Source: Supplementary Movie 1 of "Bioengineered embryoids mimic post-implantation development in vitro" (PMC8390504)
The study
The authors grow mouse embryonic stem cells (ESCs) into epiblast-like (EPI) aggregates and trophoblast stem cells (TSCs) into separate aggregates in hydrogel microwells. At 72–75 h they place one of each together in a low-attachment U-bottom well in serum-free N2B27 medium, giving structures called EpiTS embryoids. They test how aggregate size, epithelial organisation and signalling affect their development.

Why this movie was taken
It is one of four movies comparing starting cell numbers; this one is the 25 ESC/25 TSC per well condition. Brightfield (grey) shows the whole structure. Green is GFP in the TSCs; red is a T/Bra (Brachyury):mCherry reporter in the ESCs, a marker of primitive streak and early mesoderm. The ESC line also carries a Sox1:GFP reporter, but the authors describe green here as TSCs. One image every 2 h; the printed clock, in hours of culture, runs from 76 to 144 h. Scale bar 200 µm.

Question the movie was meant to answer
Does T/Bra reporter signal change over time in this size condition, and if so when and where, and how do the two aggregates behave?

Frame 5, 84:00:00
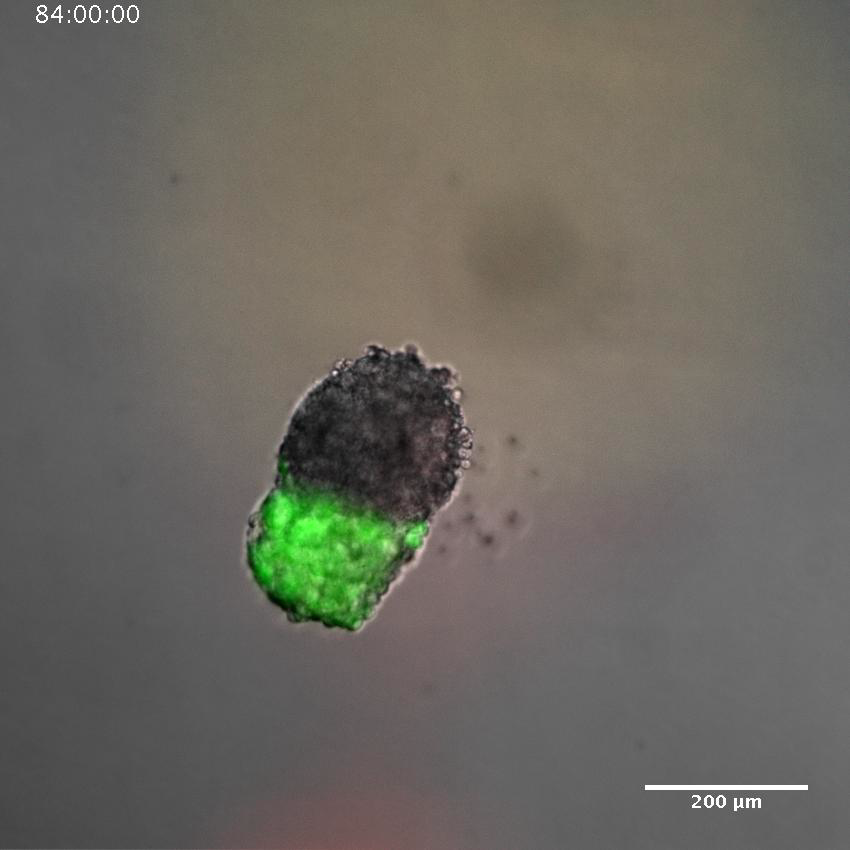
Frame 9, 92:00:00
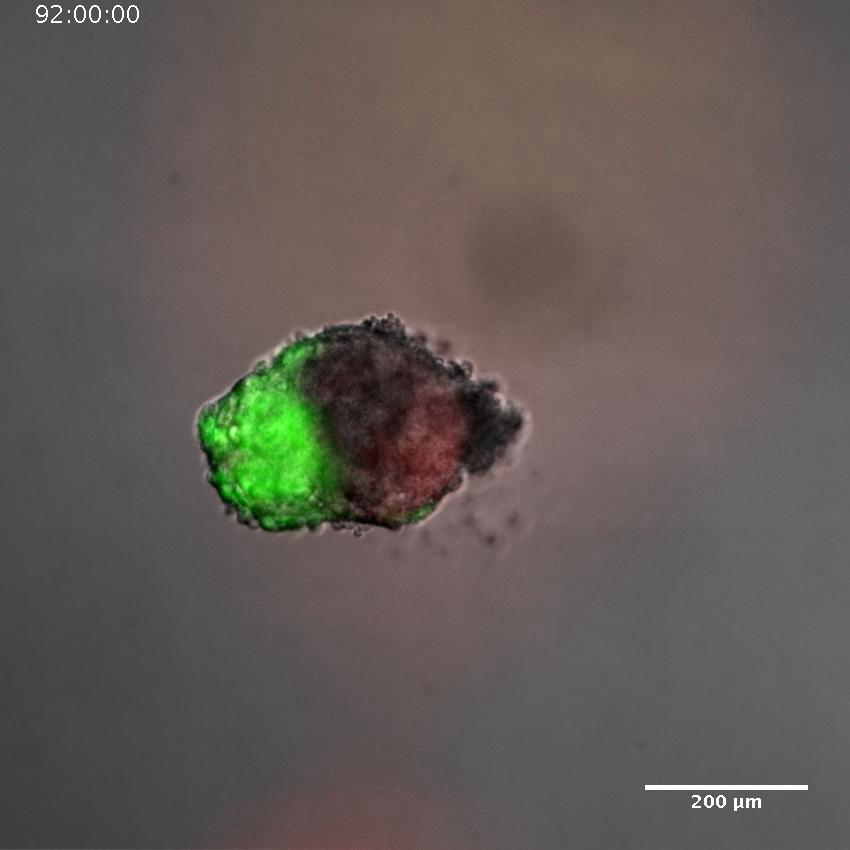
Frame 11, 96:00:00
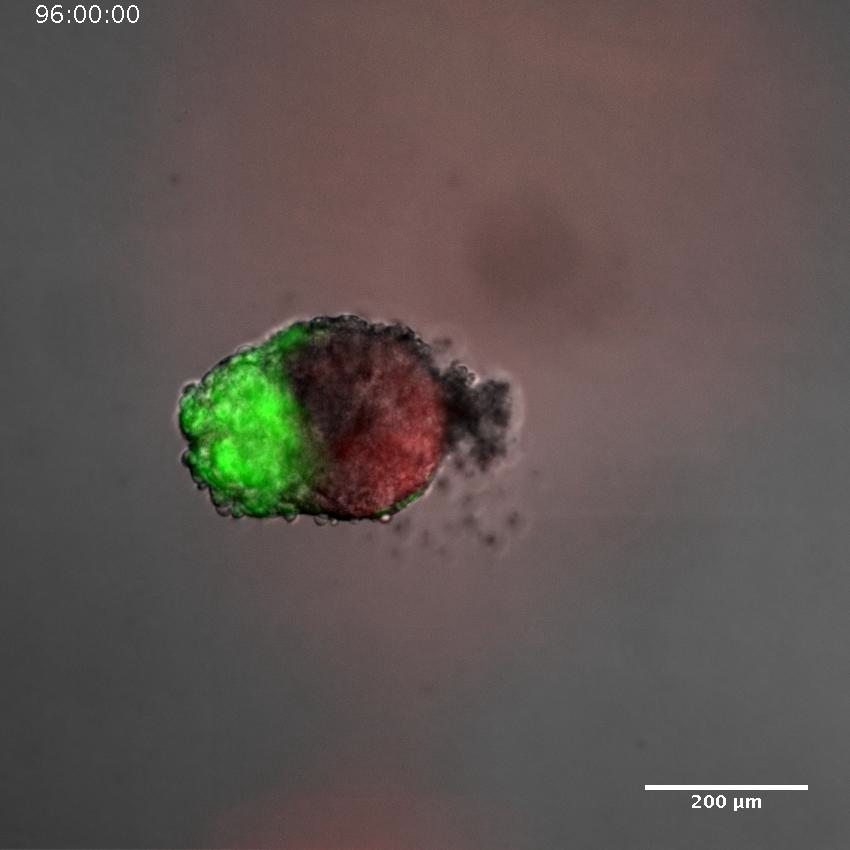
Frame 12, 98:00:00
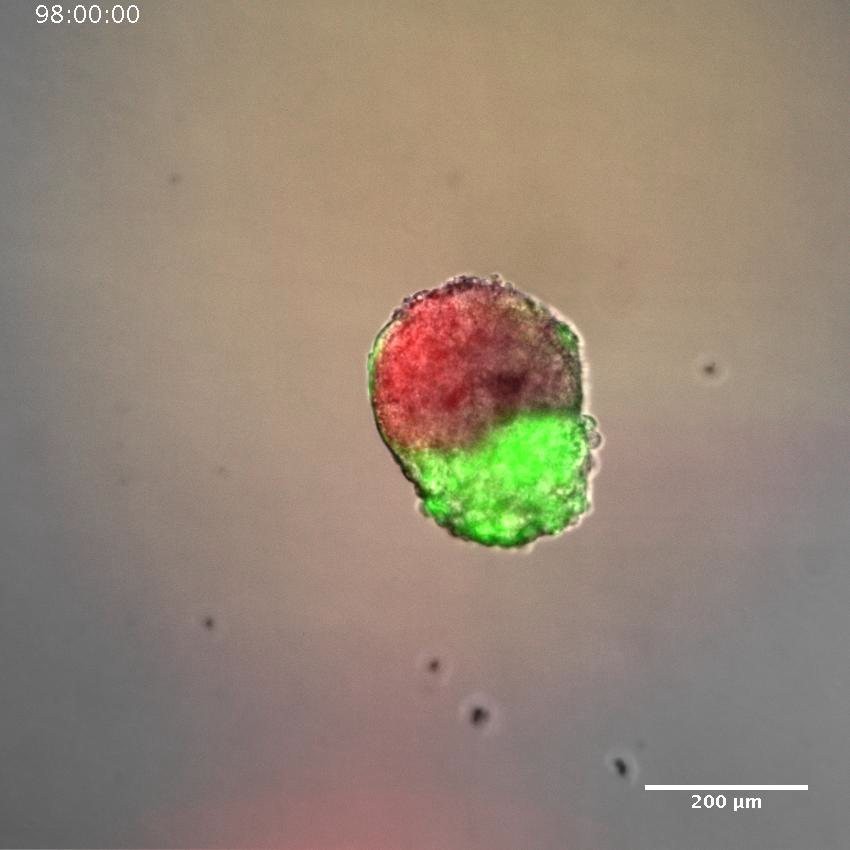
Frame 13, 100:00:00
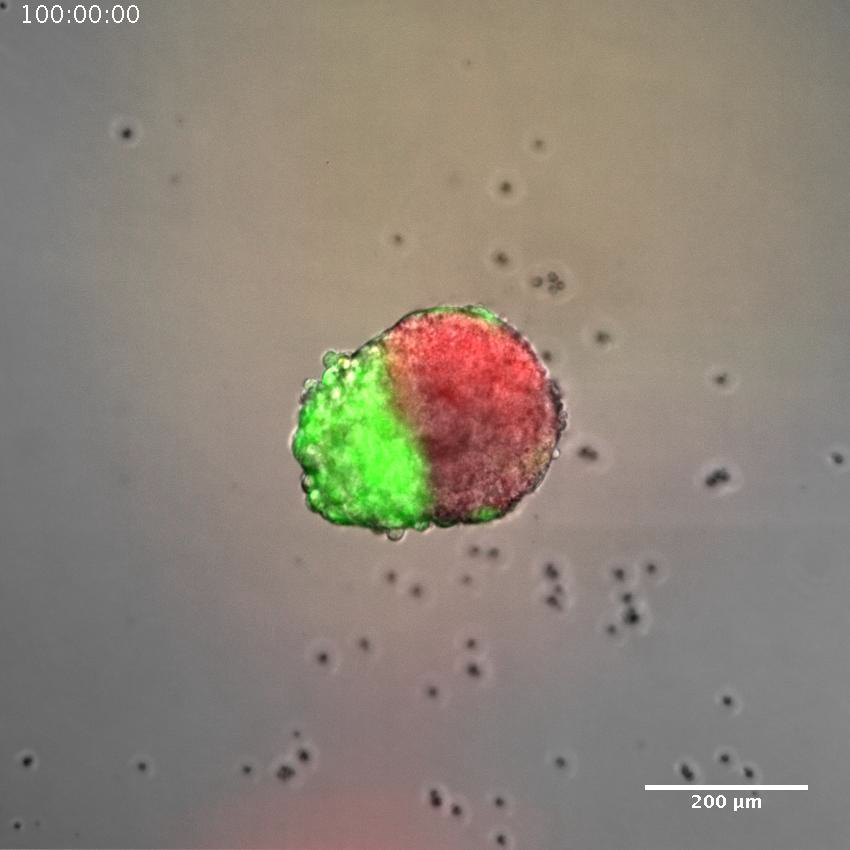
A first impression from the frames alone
T/Bra appears mostly away from the TSCs but ends as a crescent against them. Seen: reporter is faint from about 84 h and distinct by 88 h on one EPI flank. It fills the tissue along the main TSC face last (108-112 h). By 138-144 h strong signal survives mainly beside the TSCs. In the embryo, extraembryonic ectoderm supplies BMP4 that helps start T/Bra. Inference: onset here may depend on EPI-intrinsic Wnt/Nodal symmetry breaking, while TSCs support maintenance or delay progression. Alternatives are greater tissue thickness near the interface, mCherry stability, and projection hiding the true 3D position of onset.

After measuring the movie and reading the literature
Mesoderm reporter starts off trophoblast in small embryoids
In both movies of small stem-cell aggregates (2 of 2), the mesoderm reporter first became clear away from the attached trophoblast, whereas in both size-matched movies of large aggregates (2 of 2) it became clear at the trophoblast's edge; a later crescent against the trophoblast was clear in only one of the two small-aggregate movies.

What would decide the cause is missing: no EPI-only control at 25 ESC was found, no 3D view of onset exists here, and Movie 6 could not be opened. What follows is about position and timing in single embryoids.

In the embryo, extraembryonic ectoderm helps to start Brachyury (T) in the neighbouring epiblast. In Movie 1 T instead becomes visible at 88 h on an EPI flank off the TSC face; by 96 h EPI quarters from near to far read 1/18/29/-3. This is off the interface, but only slightly beyond mid-EPI by the brightest-pixel measure (0.51 against a mean of 0.43), with debris in the mask. Red reaches an interface corner by 98-100 h and the near quarter leads by 106 h, so the reader's 108-112 h is late.

Movie 2, the other 25-ESC movie, is clearer: a cap at the opposite pole at 98 h, its half-maximum edge 77 px from the GFP. Near tissue there is brighter in brightfield, so shadowing is unlikely. In Movies 3 and 4, with 100 ESC, the clear domain sits at the interface corner, distance fraction about 0.2-0.3, although glow in Movie 4 makes its values before 120 h unreliable. Off-interface onset is thus 2/2 small, 0/2 size-matched large.

The ending is less general. Movie 1 ends as a TSC-side crescent: 134/87/45/26, brightest pixels 43 px from GFP against 101 px at 96 h. Movie 2 ends with red in the nearer half, but its brightest patches stay about 90 px away, so growth of the far tissue explains most of the change. In Movie 10 late red is at a separate tip.

The paper offers a likely cause: 25-ESC aggregates are poorly epithelialized, and non-epithelialized EPI turns on T without TSCs in 54/55 cases, epithelialized in 0/55. I infer EPI-intrinsic onset, as in gastruloids. Random placement, out-of-plane contact, and local delay by TSCs all remain possible. TSC maintenance is untested, and stable mCherry or thickness may shape the crescent.

The authors report size effects on timing and coverage, and spread through non-epithelialized EPI; I found no onset position for small EPI, and Fig. 2a skips from 72 to 120 h. The nearest paper opened finds mostly distal T in human ESC/TSC aggregates. What is left as new is the size contrast, on four movies. Scoring onset position in the 53 existing 25-ESC time-lapses (26 + 27, Fig. 2b) would test it directly.

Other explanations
1. TSCs or the contact zone delay T in adjacent small-EPI tissue (about 20%). FOR: both onsets avoid the interface; human ESC/TSC aggregates have mostly distal T. AGAINST: 100-ESC EPI starts at the interface corner; Bmp4 beads and TSCs raise T. Not tested.
2. Projection or rotation: first T cells touch TSCs above or below the plane (about 15%). FOR: 2D views; in Movie 1 the domain meets the interface corner after the 98 h rotation. AGAINST: in Movie 2 the cap is at the opposite pole at 98-104 h, edge 77 to 41 px. Cannot be excluded.
3. Opaque tissue hides red near the interface (about 5%). FOR: Movie 1 near zone is dark in brightfield (30-38 against 60-65 at 90-96 h), and Movie 2 has a dark band near the interface at 100-104 h. AGAINST: the Movie 2 near quarter as a whole is brighter in brightfield at 102 h (94 against 60) with less red (4 against 31).
4. Chance position, or GFP-positive cells on the EPI surface acting locally (about 10%). FOR: green patches on the rim beside first red in Movie 1. Not measured in any movie.
5. Late pattern from thickness, stable mCherry or growth dilution: not separable from real T maintenance; Movie 2's constant distance in px favours growth there.
6. Bleed or well glow in the large-EPI comparison: red is also raised inside the GFP mass in Movie 4 at 108-116 h, so its early 4 px edge is unreliable; the corner domain is clear only from 120 h.

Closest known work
Nearest: PMC10212713 (opened), human ESC/TSC aggregates with T mostly distal to TSCs (proximal-region T in 50.2% and distal in 75.4% of the reported proportion). Same: T away from trophoblast. Differs: human, fixed, FGF2-treated, lumenised, assigned to a TSC influence, no size comparison. Left as new: in mouse live movies, off-interface onset with small EPI and interface onset with large EPI.
PMC8390504 (source, opened): same data; size and epithelium effects on timing and coverage, not small-EPI onset position.
PMC5702072 (opened): gastruloids polarise T without extraembryonic tissue, which is proposed to bias rather than induce. Differs: no TSCs.
PMC11607688 (opened): even then polarised T, 50-1000 cells. Differs: no TSCs, opposite order.

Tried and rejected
First segmentation gave no output. The second mask took in debris and a well scratch; with it, Movie 1 top ranks at 90-96 h were 0.49-0.57 with correlation of red and distance from 0.27 to -0.06, so it did not support distal onset; the tightened masks still hold debris. Movie 3 brightest-pixel fractions at 104 and 108 h were 0.41 and 0.37, from a dim core near background, before the corner domain at 112 h (0.22); not counted as onset. Repeated frames rejected (minimum neighbour difference 5.0). Withdrawn from the first draft: that Movie 2 lacks green surface patches (not measured), that Movie 7 onset is at the TSCs (ambiguous), and that the movies contradict the paper's 120 h sentence. Sixth movie refused.

